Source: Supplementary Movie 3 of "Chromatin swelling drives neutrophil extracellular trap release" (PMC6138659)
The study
The authors isolate neutrophils from the blood of healthy human donors, stimulate them to form neutrophil extracellular traps (NETs, DNA-containing material outside the cell), and use live fluorescence and atomic force microscopy to study the physical side of this process in single cells.

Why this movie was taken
It is part of the basic description of how chromatin behaves over time in many cells at once. Cells were seeded in a flow chamber and stimulated with PMA (100 nM in the methods), a chemical trigger of NET formation. Chromatin is stained with Hoechst 33342 (shown in grey); the cell membrane and cytoplasm are not labelled. Single panel, conventional wide-field fluorescence, a 2D view. One frame per minute; the printed clock runs from 00:02:00 to 03:30:00 h, probably counted from PMA addition (not stated for this movie). Temperature is probably 37 °C. Scale bar 50 µm.

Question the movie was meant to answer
Do the shape, area and brightness of the stained chromatin change after PMA, when, and how alike are individual cells?

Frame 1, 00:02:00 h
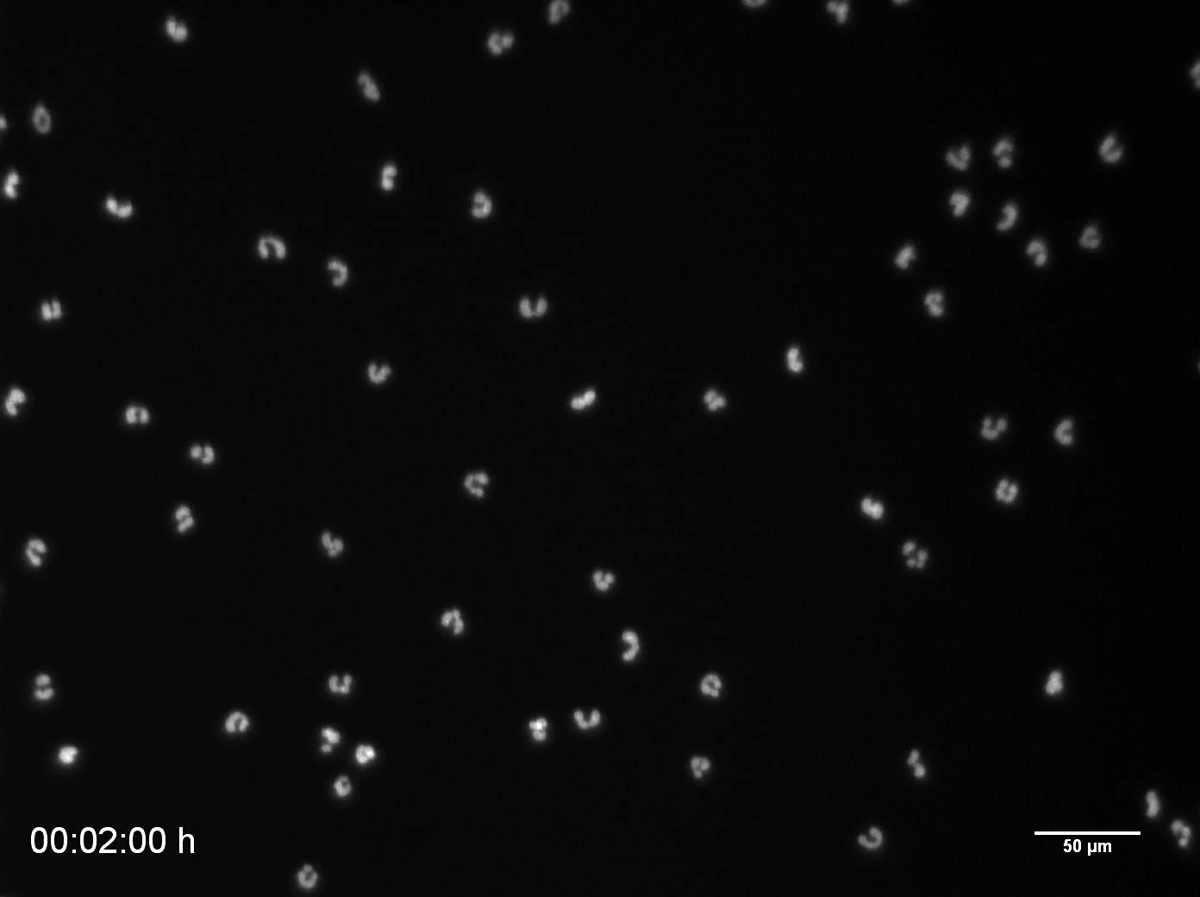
These are human blood neutrophils, short-lived killer cells whose mature nucleus is divided into lobes joined by thin chromatin bridges, with most of the DNA packed as silent heterochromatin. Hoechst binds that DNA, so each bright body is one cell's nucleus; the granules, cytoskeleton and plasma membrane around it are present but unlabelled.

PMA bypasses surface receptors and activates protein kinase C directly. In other work this switches on NADPH oxidase, and the resulting oxidants help release elastase and myeloperoxidase from granules; these enzymes, with histone modification, loosen chromatin until it swells, breaks through the nuclear envelope and finally leaves the cell as a NET. The movie can follow only the DNA side of that sequence: when chromatin loses its lobes, expands and dims, and whether cells do so together.

At 2 min the chromatin is still in its resting form. Nearly every nucleus is a compact U, C, S, ring or cluster of two to four lobes with clear gaps, and no DNA is visible outside the cells. Cells already differ in lobe arrangement, and a few nuclei are brighter and more compact, probably because their lobes overlap in this 2D view. The cells are mostly well separated, so each can serve as its own before-and-after comparison.

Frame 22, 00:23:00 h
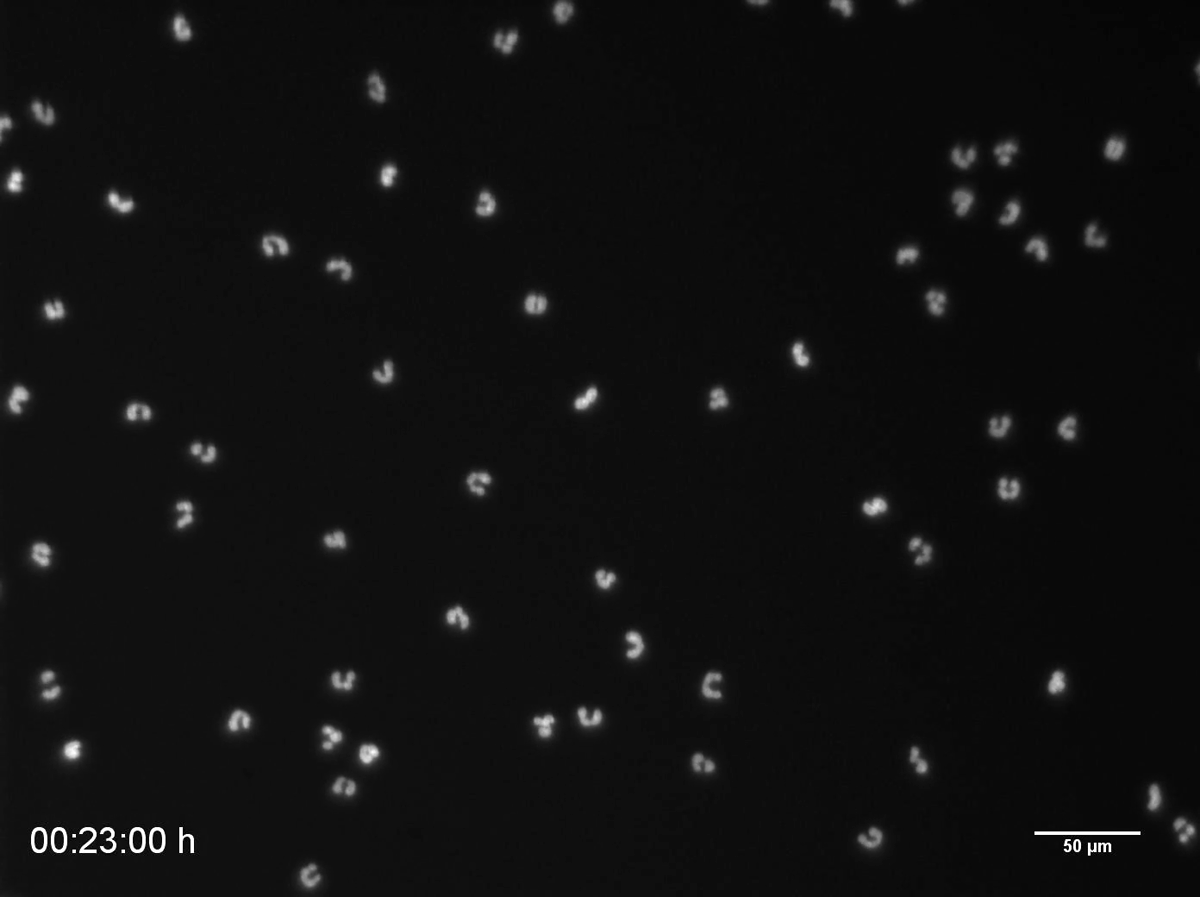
The neutrophils are still in a lag phase: 21 minutes on, their chromatin remains condensed and lobed, with clear gaps and no consistent swelling, dimming or DNA outside the cells. PMA's kinase and oxidant signalling is probably already under way, but Hoechst cannot report it, so any early biochemistry has not yet loosened the DNA on a visible scale.

The nuclei are not rigid, however. Several closed rings open into C or U shapes or separate lobes, mostly within about the first 10 minutes, while at least one open U draws its arms together into a near-ring later on. Since these changes go both ways and differ between neighbours, they look like lobes being repositioned rather than decondensation. The cytoskeleton probably moves them as the cells adhere and spread; mature neutrophil nuclei are known to be unusually pliable because they contain little lamin A. The cells barely change their relative positions, so they are settled rather than crawling.

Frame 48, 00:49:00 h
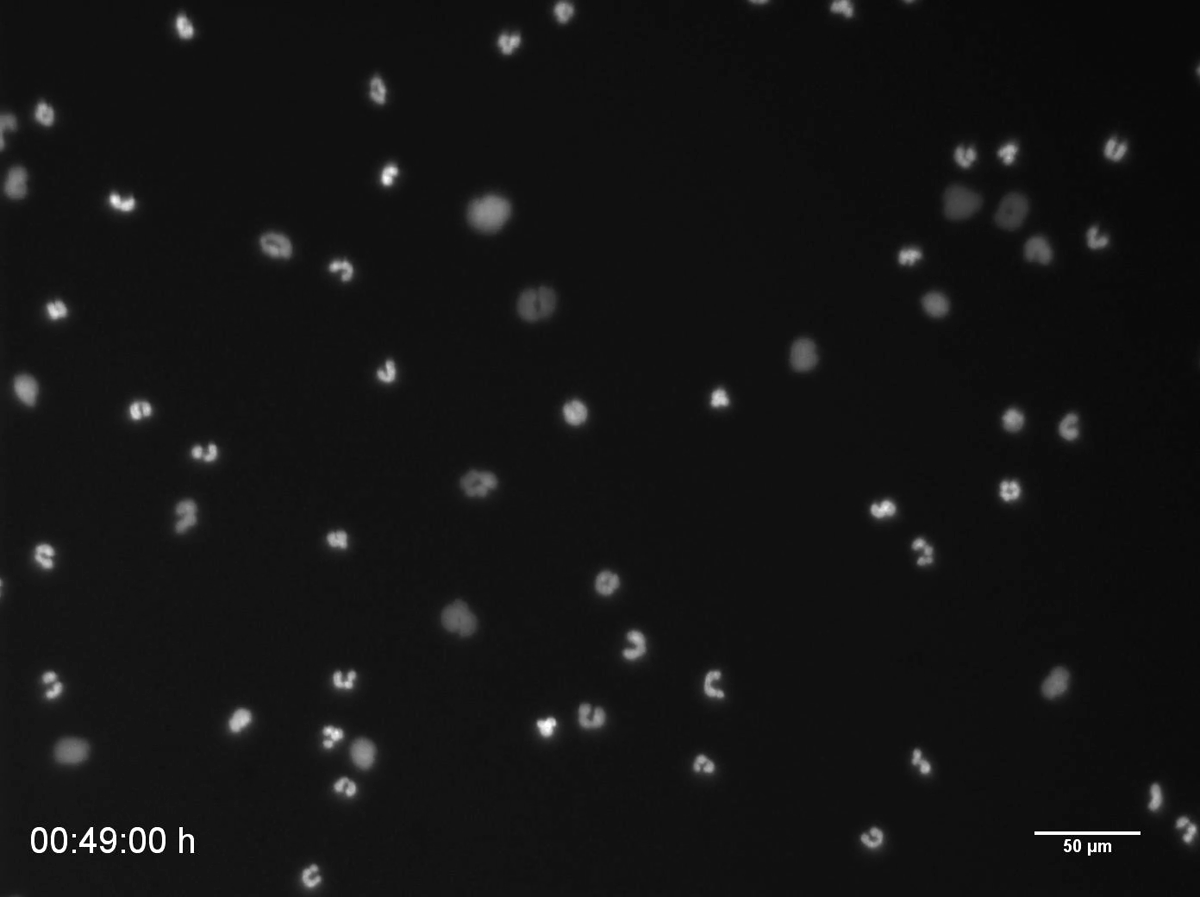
The neutrophils leave the lag phase one by one, and by 49 min roughly a third have begun to decondense their chromatin while neighbours keep compact lobes. The first swell and dim at about 25-28 min, and more join from about 40 min. Lobes thicken and merge, sometimes turning into a smooth disc within about 5 min, though some swollen nuclei still show their lobes. Dimming fits the same DNA spread over a larger area. Enzymes and histone modification probably start this loosening, and the chromatin's own swelling pressure may then drive it. Neighbours share the same PMA, so the spread in timing suggests each cell crosses its own threshold. Nuclei still in lag gain about 15% in brightness without changing size, probably slow Hoechst loading rather than compaction.

Expansion is not always one-way: a few swollen nuclei later become smaller and brighter, probably because the cell rounds up and stacks its DNA deeper. One rounds like this by 36-40 min, then at about 41 min jumps from about 14 to 19 µm across within 2 min while its total Hoechst signal nearly doubles. DNA cannot double that fast, so dye has probably gained sudden access. That suggests NET release, but without a membrane label rupture is unproven.

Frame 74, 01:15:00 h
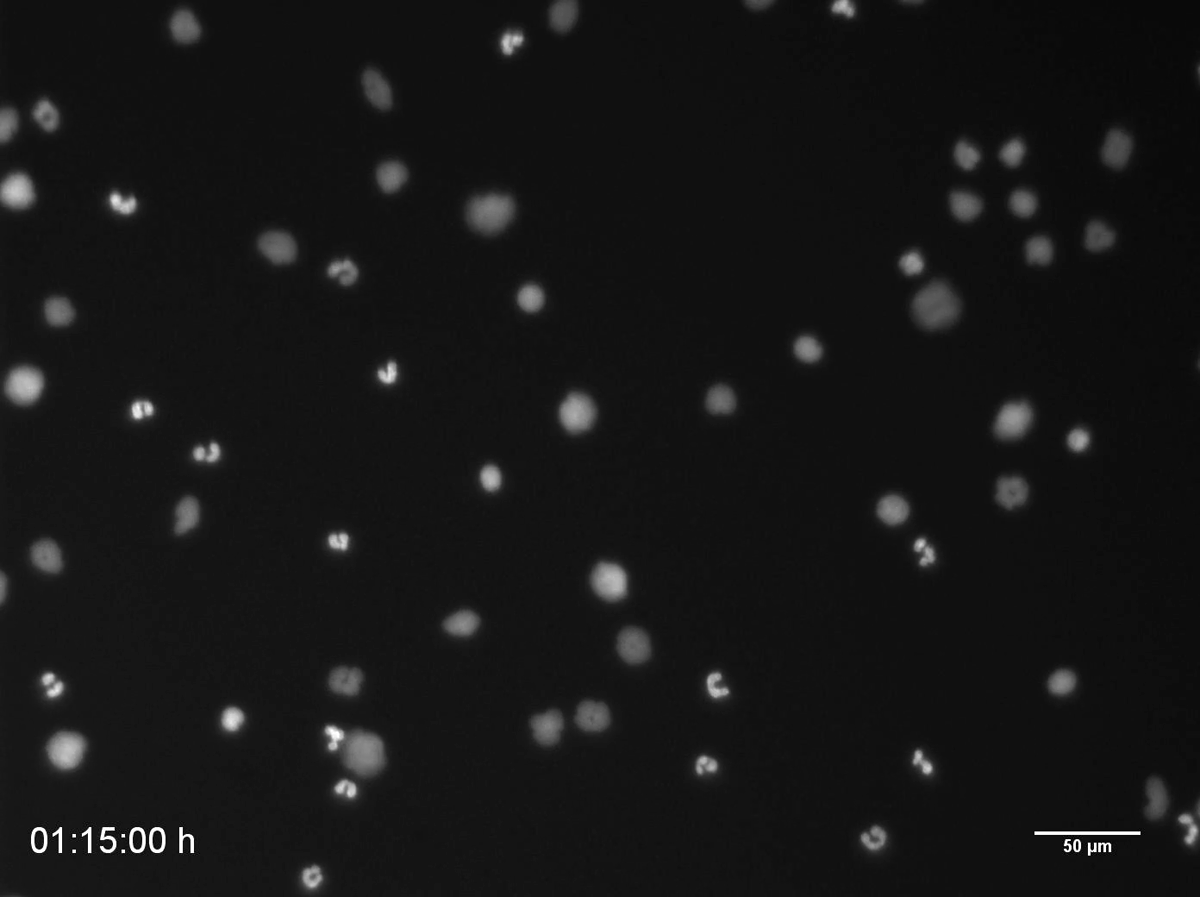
Chromatin decondensation has spread to about 70% of the neutrophils, and the sequence is clearer. Lobes fuse into a dim, swollen body, which often draws in to a smaller, brighter disc and then suddenly expands. One lobed nucleus swells by 58 min and is compact and rounded by 62 min. Rounding, which I earlier reported in a few cells, now looks like a common step; cytoskeletal breakdown and weakening adhesion probably let the cell round up around chromatin that is already loose.

About eight more cells make the sudden expansion, most to about 18-23 µm, each within about 2-3 min and without shrinking back. That speed suggests a barrier giving way, probably the plasma membrane, so swollen chromatin springs outward. Some bodies look brighter afterward and others dimmer, because the DNA spreads at the same moment. Yet the total Hoechst signal of each isolated body rises about 1.8- to 2.3-fold in those same minutes, after staying flat just before. Better dye access is the likely reason, so total signal marks the step more reliably than apparent brightness.

Roughly 30% remain compact and lobed, including one touching an expanded neighbour, so contact alone does not trigger decondensation.

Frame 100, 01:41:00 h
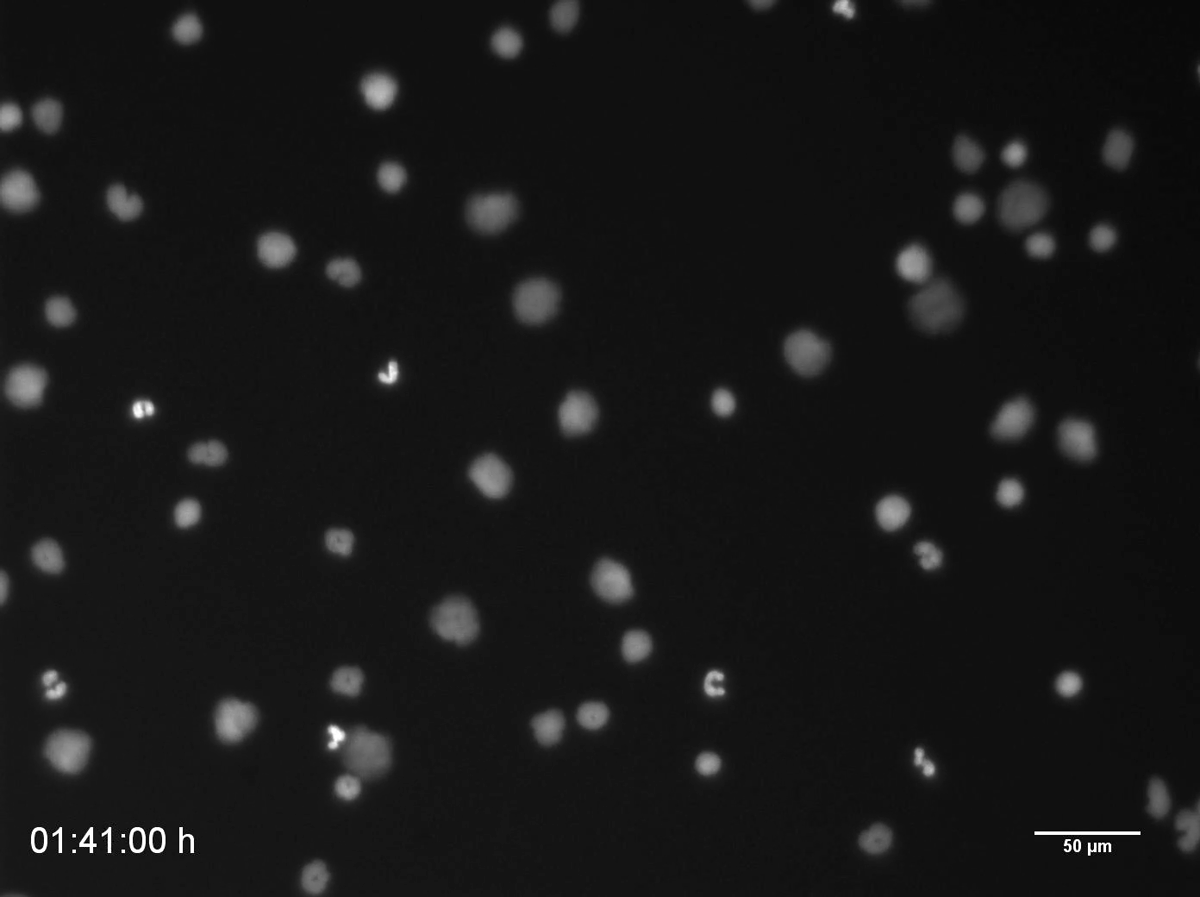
Most neutrophils are now committed, and only about seven still have compact, lobed chromatin. Several late responders, such as an isolated U-shaped nucleus that thickens and dims by 1:24, repeat the early cells' sequence. Their delay therefore probably reflects a longer lag before decondensation rather than resistance to PMA. The compact nucleus touching an expanded neighbour still has not followed.

About ten more cells expand abruptly, most from a small rounded disc, and their total Hoechst signal again rises steeply, 1.5- to 2-fold. Two go from swollen to drawn-in to expanded within this interval, which strengthens rounding as the usual step before probable rupture. The rounded pause varies: one cell expands about 8 min after drawing in, while the nucleus that rounded at 1:02 stays compact for some 20 min and then opens within about 2. Membrane and cortex strength probably differ between cells.

Expansion also has a slower tail: several chromatin bodies appear bright just after opening, then widen by a further 8% or so and dim by about 10% over the next 10 min. This fits released chromatin relaxing and diluting, with the early brightness only transient.

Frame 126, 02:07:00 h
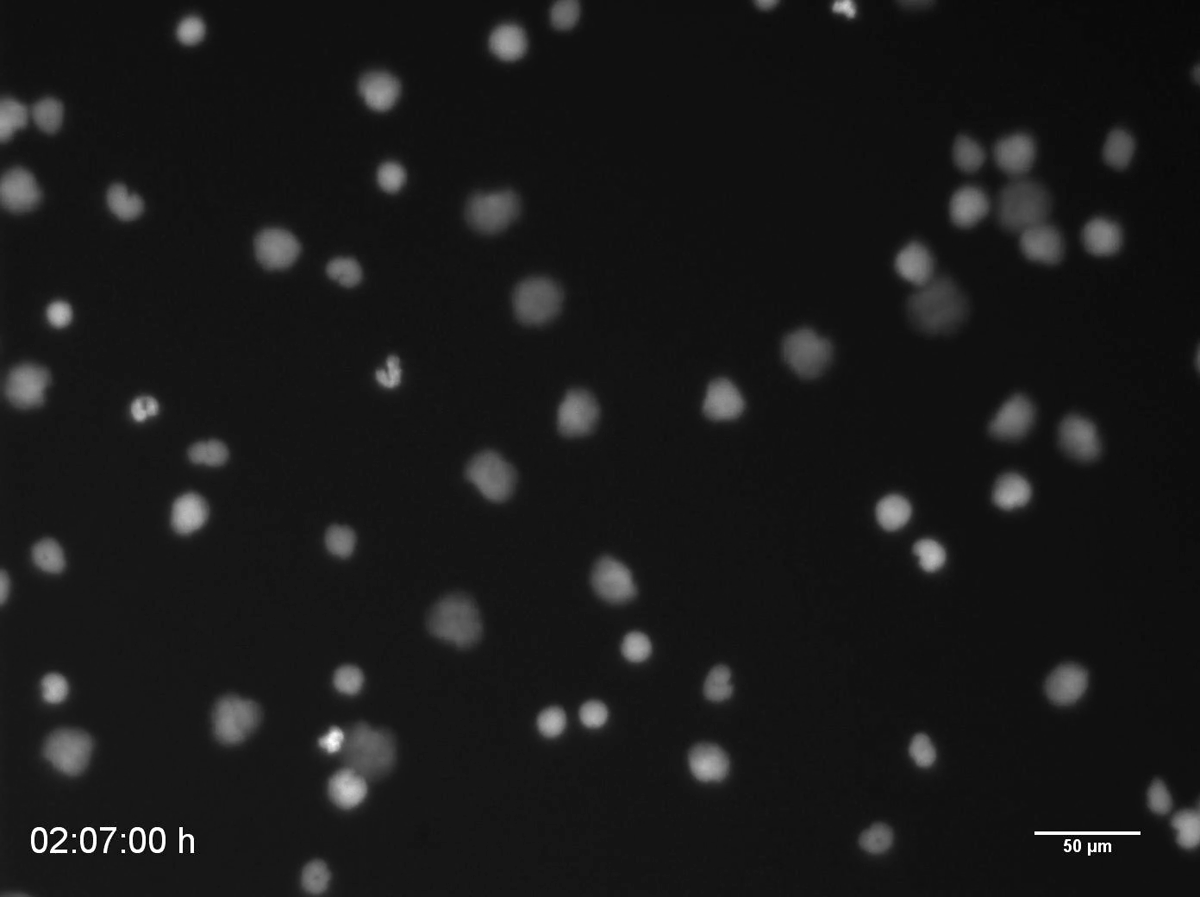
The neutrophils are now moving mainly from swollen or rounded to released, and almost none is left at the start. Of the compact nuclei seen at 1:41, only two remain fully condensed: one at the field edge and the one touching an expanded neighbour. Two others keep their lobes but have dimmed and softened, and the rest have loosened further. A C-shaped nucleus turns dim and swollen between 1:41 and 1:50, while another lobed one swells and is rounded by 2:07, so late starters are not slow once they begin.

About a dozen cells expand abruptly, one from about 13 µm at 1:44 to 19 µm at 1:46. Four near a large expanded body open between about 1:45 and 1:58, but isolated cells do so too, so a neighbour effect is possible, not shown.

Progress also stalls at different steps: some nuclei stay swollen and C-shaped or bilobed throughout, and one rounded disc stays closed although its total Hoechst signal has about doubled since 1:00. A few others also gain signal gradually rather than in one jump. Dye entry can therefore precede chromatin expansion, perhaps because the membrane leaks while the cortex still confines the DNA. Decondensation does not fix the time of probable rupture; cell-specific cortex weakening may.

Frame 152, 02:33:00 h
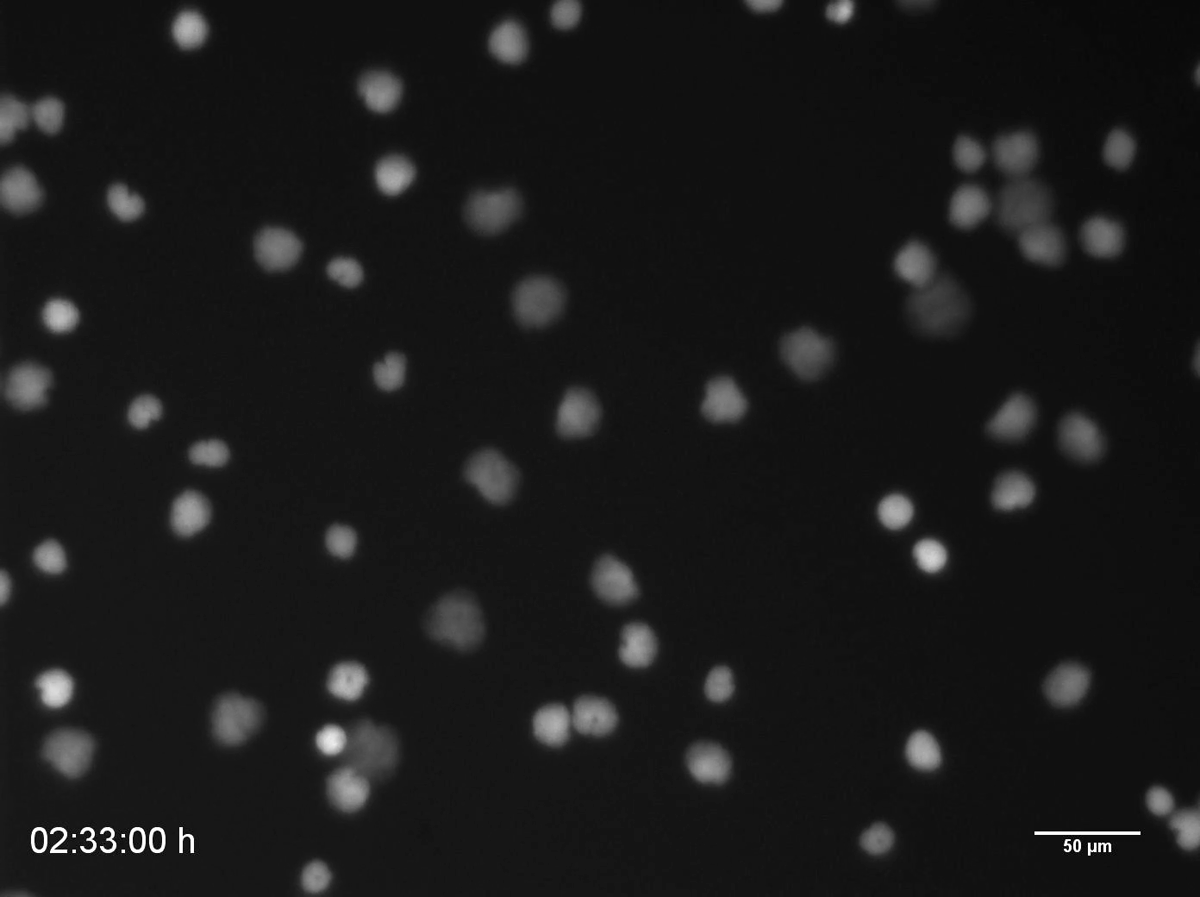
The last condensed nuclei now give way, so every neutrophil in view has begun decondensing. The long-delayed nucleus touching an expanded neighbour loses its lobes from about 2:11 and is a smooth, bright disc by about 2:21; the one at the field edge has lost its lobes by 2:33. Contact did not prevent the change, and its late timing argues against contact triggering it. The two softened nuclei that still showed lobes at 2:07 lose most of their gaps by about 2:25.

About nine more cells expand abruptly, one from roughly 15 to 19 µm by 2:11, and several do so 25 to 40 min after rounding. In one small group, three open separately, by 2:11, 2:16 and 2:20, even though two lie almost side by side, so probable rupture remains largely a single-cell event. Some opened bodies keep notches or dim centres, suggesting chromatin swells as a cohesive gel, perhaps around residual cell contents.

Several swollen C-shaped or bilobed nuclei remain stalled, while bodies opened earlier barely change, as if swelling is near equilibrium.

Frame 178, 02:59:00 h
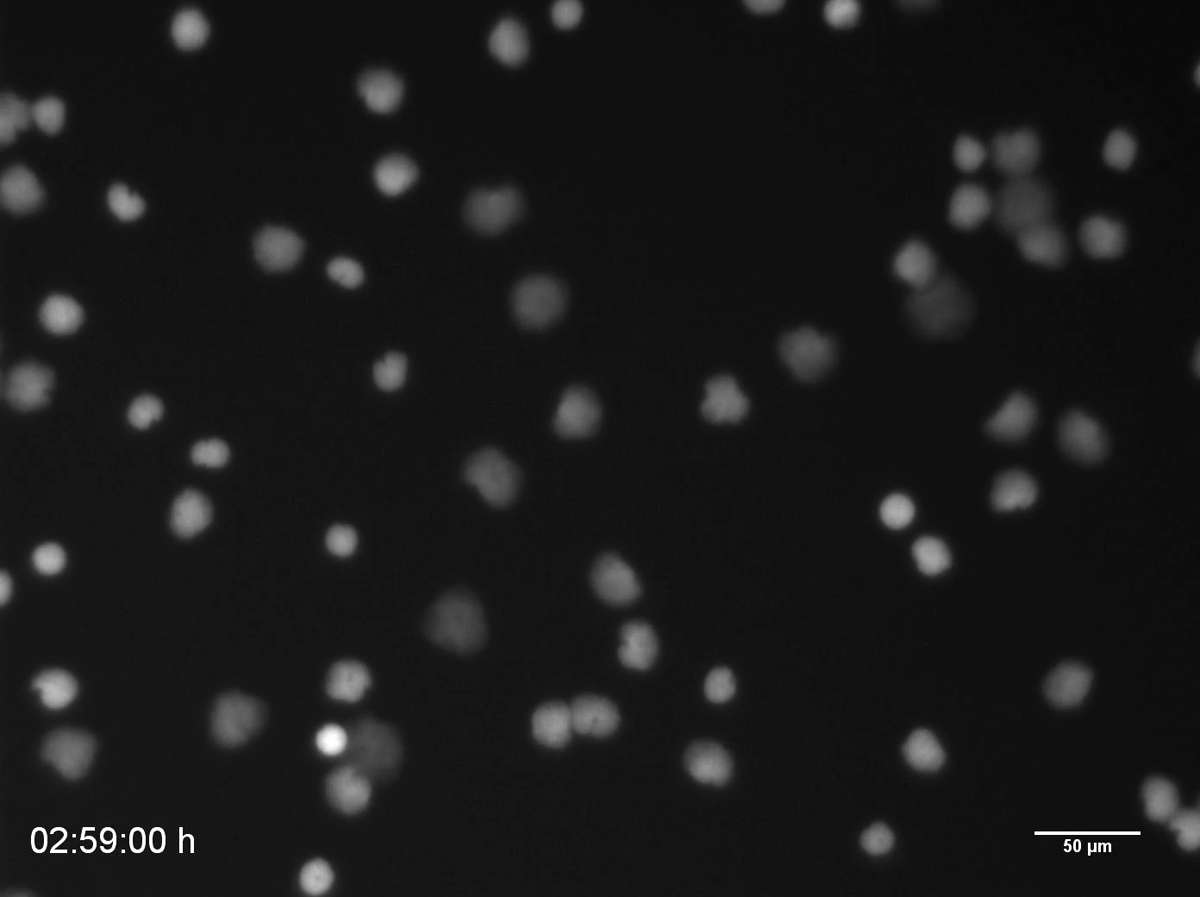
The neutrophils release chromatin more slowly now, with only two or three probable ruptures against about nine in the previous interval. One near the field edge goes from about 14 to 19 µm between 2:37 and 2:42, some 50 min after it rounded. Another stays a smooth, bright disc until 2:50, then is wider, dimmer and irregular by 2:55, while the disc beside it stays round, again suggesting that each cell's own barrier sets the moment. Its total Hoechst signal does not jump, having already risen about twofold well before. Dye entry and chromatin escape are therefore separable: probably the membrane leaked first and the cortex gave way later.

The long-delayed nucleus beside an expanded body is still a compact, bright disc about 39 min after it first rounded, within the range of pauses seen in cells that did open.

A few small nuclei lose their lobes and become rounder, so some apparent stalls are slow progress. At least five others keep a C-shaped or bilobed outline. Recently opened bodies still widen and dim slightly, while the largest barely change, which fits a chromatin gel nearing swelling equilibrium.

